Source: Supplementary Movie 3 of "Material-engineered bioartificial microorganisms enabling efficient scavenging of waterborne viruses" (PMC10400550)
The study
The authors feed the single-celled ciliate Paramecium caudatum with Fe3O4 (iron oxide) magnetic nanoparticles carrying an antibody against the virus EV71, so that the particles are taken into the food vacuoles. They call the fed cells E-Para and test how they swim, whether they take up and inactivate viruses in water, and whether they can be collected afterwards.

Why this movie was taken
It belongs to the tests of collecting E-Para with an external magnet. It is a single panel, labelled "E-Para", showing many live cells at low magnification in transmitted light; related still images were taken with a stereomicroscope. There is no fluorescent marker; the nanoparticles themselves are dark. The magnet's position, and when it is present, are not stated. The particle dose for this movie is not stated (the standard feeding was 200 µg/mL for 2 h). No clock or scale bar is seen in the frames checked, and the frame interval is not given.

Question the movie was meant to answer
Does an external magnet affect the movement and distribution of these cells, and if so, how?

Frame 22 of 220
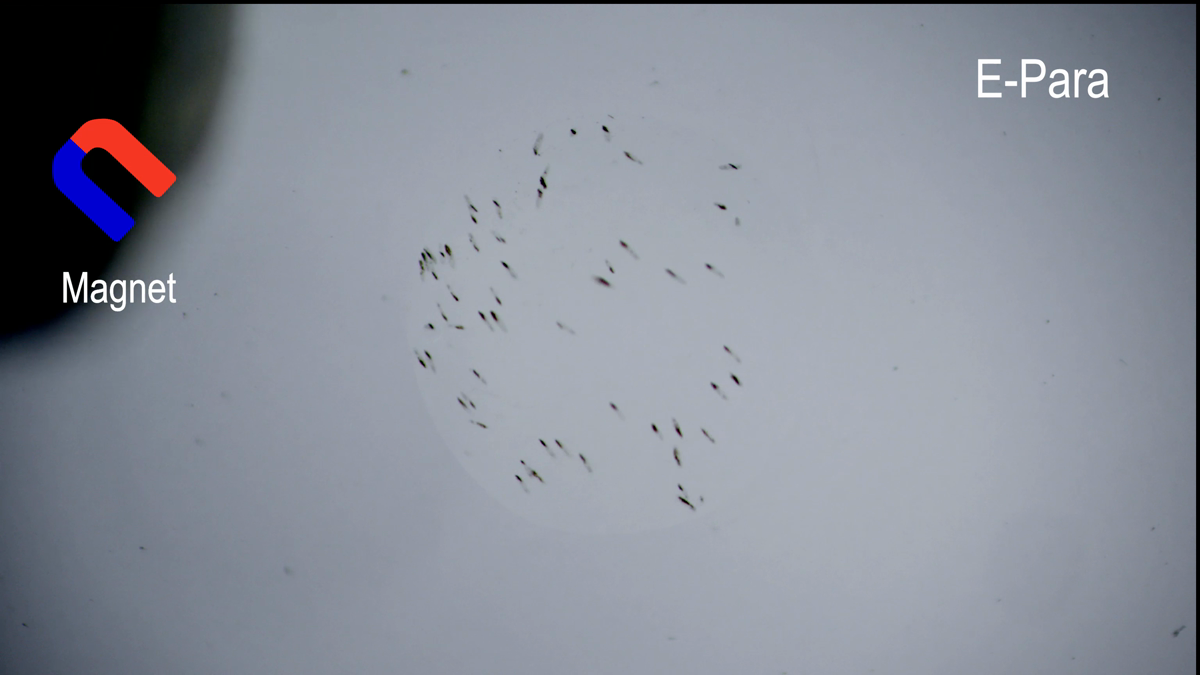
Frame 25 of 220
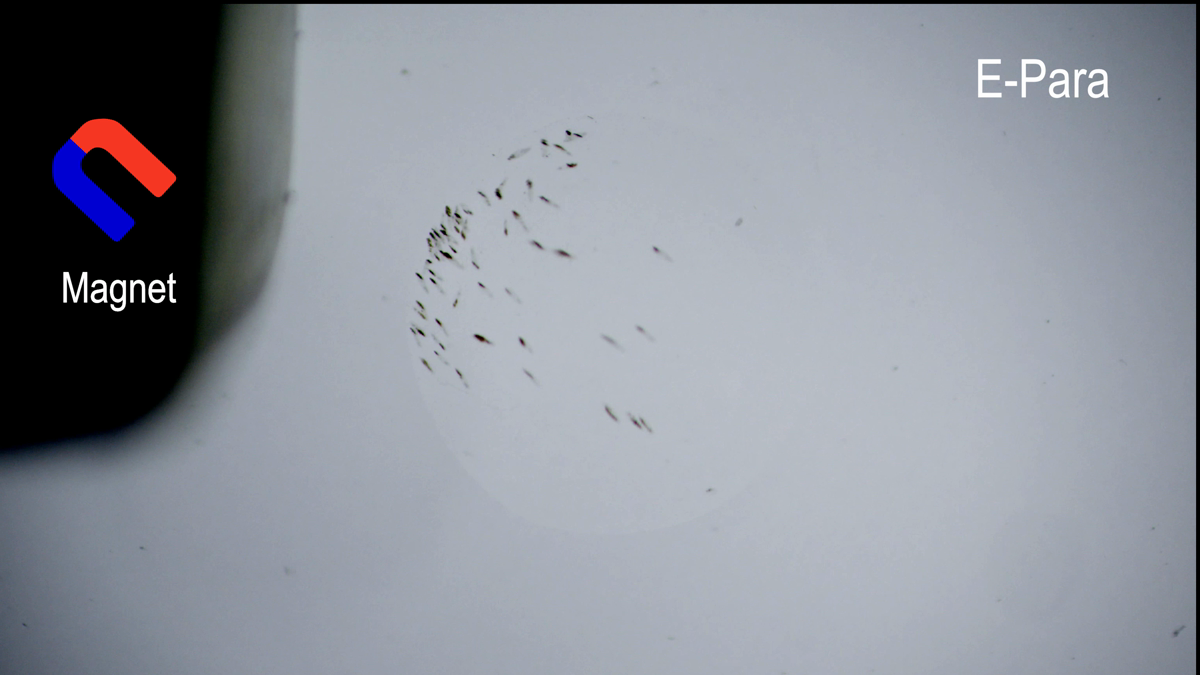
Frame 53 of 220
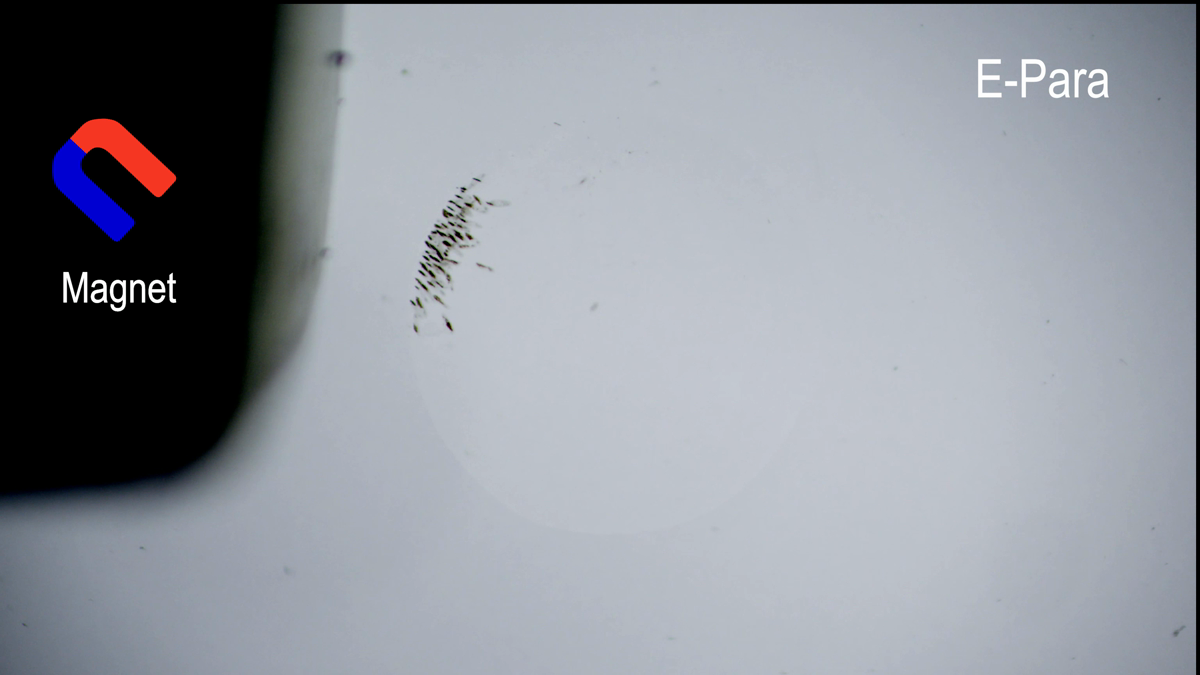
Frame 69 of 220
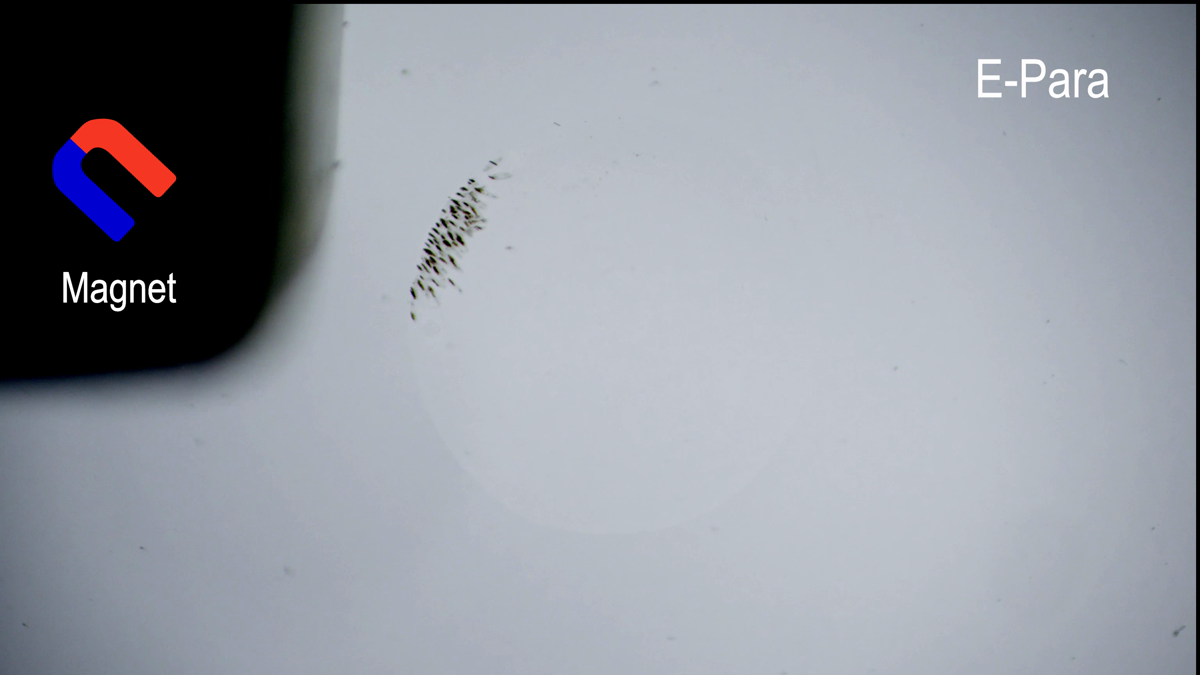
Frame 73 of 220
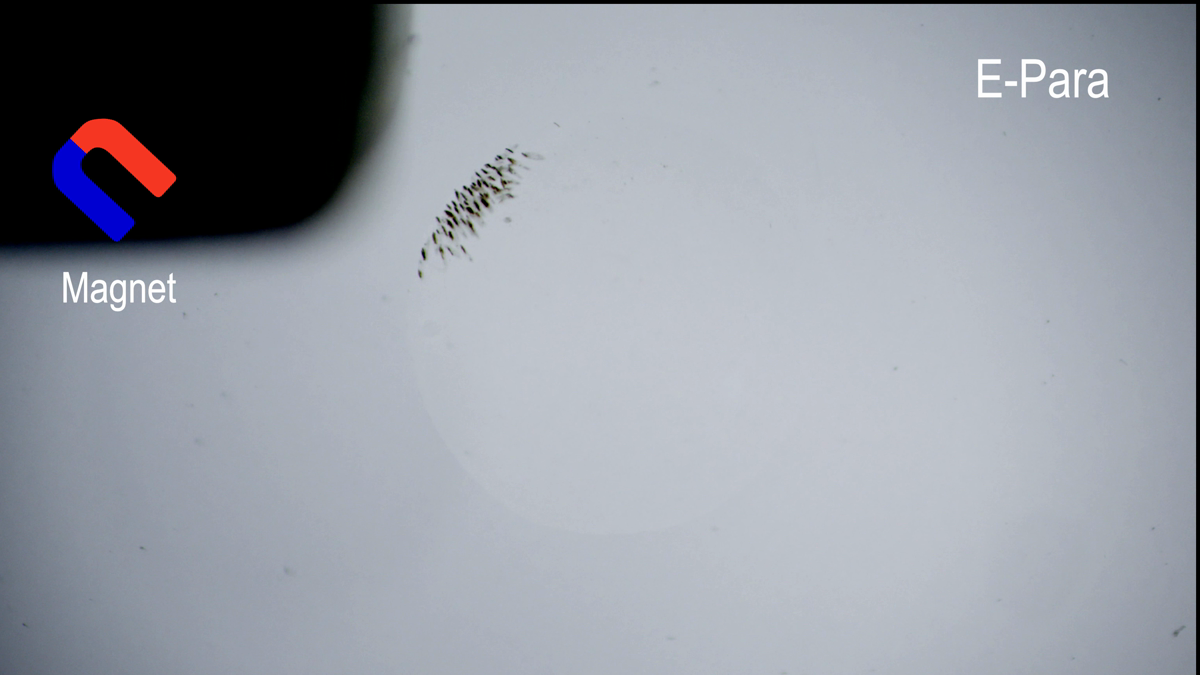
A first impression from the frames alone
The leading end switches with the magnet, suggesting tail-first towing. Seen: freely moving cells mostly lead with the pale end (counts in the notes: about three to one before capture and nine to one after the first release). Cells drawn to the magnet mostly lead with the dark end. On release they go back into open water pale end first, without an obvious turn-round phase. Known: Paramecium swims anterior first apart from brief reversals. Inference: the cargo sits toward the rear and the gradient drags the cell backwards against its thrust. Collection would then not be steered swimming, and cells would be ready to leave as soon as the pull stops. Darkness is not proof of iron, because unfed cells can also be darker toward the rear.

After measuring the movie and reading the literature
Magnet draws iron-fed Paramecium in tail first
In one filmed drop, 27 of 30 tracked iron-fed Paramecium runs toward a magnet went tail first, and after the magnet left 25 of 27 tracked runs went head first again.

What could not be tested comes first: no file shows the cilia, the iron or the field, and no unfed or immobilised cells are filmed with a magnet. The change of leading end is seen; its cause is inferred, from one drop whose cells were captured twice.

A free Paramecium swims anterior first. In the paper's close-up movies the darker end trails in 58 of 65 unfed tracks (1 leads) and 81 of 100 fed tracks (4 lead). The dark end is thus normally the rear, but since unfed cells share it, darkness does not map iron.

In the magnet movie free cells lead with the pale end in 36 of 49, 32 of 38 and 56 of 66 moving track segments. Once the pull dominates, 27 of 30 magnet-bound segments lead with the dark end (9 of 9 and 18 of 21). After release 25 of 27 moving segments lead with the pale end. A cruder tracker agrees in direction but weakly for capture 2 (17 to 11) and the releases (20 to 9, 7 to 6). Smear is unlikely: held cells keep the pale end, on the side away from the magnet.

How the switch happens points to dragging. In capture 2, cells with the rear toward the magnet go from about 13 px/frame away from it, through a standstill at frames 111-113, to about 15 toward it at frame 115. Of 15 candidate single-cell switches, 11 are clean: little turning, and lying along the magnet direction. A growing pull on a forward-swimming cell would do this. Ciliary reversal fits the graded stall and prompt head-first departure less well, but is not excluded.

The tail-first rule is not universal. In capture 1 cells align from about frame 13, before the magnet is visible, facing both ways (22 rear-toward, 14 front-toward at frame 17), and early magnet-bound segments are mixed: 8 of 13, then 5 of 10, go head first. A torque on the body axis followed by a one-way pull would explain this; no field was measured.

The paper reports recovery and return to free movement. Fig. 5a shows the same fan of pale ends without comment. The nearest paper opened saw magnetite-fed P. caudatum drawn to a drop's edge and held, without orientation. Left as new is the leading end and its reversal. An older cited paper (Furukawa and Kawano 2012) was unavailable, so 'not found' is limited. The mechanics are expected if cargo sits rearward; interest is moderate.

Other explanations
1. Active backward swimming by ciliary reversal, about 15%. For: a known Paramecium response (abstracts); cilia unseen. Against: graded stall, direction follows the magnet in both positions, prompt forward departure. May contribute.
2. Head-first steered approach as the main route, about 3%. For: 8 of 13 and 5 of 10 early magnet-bound segments (frames 13-18, 18-22). Against: 3 of 30 later.
3. Pale end is smear, about 1%. Against: held cells keep it and it leads after release.
4. Linking or polarity error, about 4%. For: first tracker weaker. Against: same code gives opposite results for capture and release.
5. Drop flow or stage drift, about 2%. Against: rim stays put; neighbours move at different speeds.

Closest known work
Nearest opened: PMC5866280: magnetite-fed P. caudatum drawn to a drop's edge by a magnet and held, slowed when the magnet is farther. Same species, cargo, attraction and slowing. Left as new: which end leads, reversal of travel with little turning, head-first departure.
Furukawa and Kawano 2012, cited there for magnetite-fed Paramecium: not found, unchecked, and could hold the result.
Abstracts only: PMC4052044, PMC10206458 (backward swimming); PMC11009914 (magnetic control of nonmagnetic organisms).

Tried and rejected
High-threshold polarity underrated alignment; replaced by peak position in a low-threshold mask, checked by overlay, where some arrows in crowded areas may still be wrong. First triplet tracker kept as a weaker check, including its 7/6 result after release 2. Three-point asymmetry: positive (dark side to magnet) in all held frames but small, and possibly affected by crowd shape; against it, frame 112 turned negative at the two larger offsets and free frame 10 was slightly positive. Whether head-first arrivals turn round at the wall could not be resolved. Duplicate frames (26, 50, 74, 98, 122, 146, 170, 194) were left out of tracking.

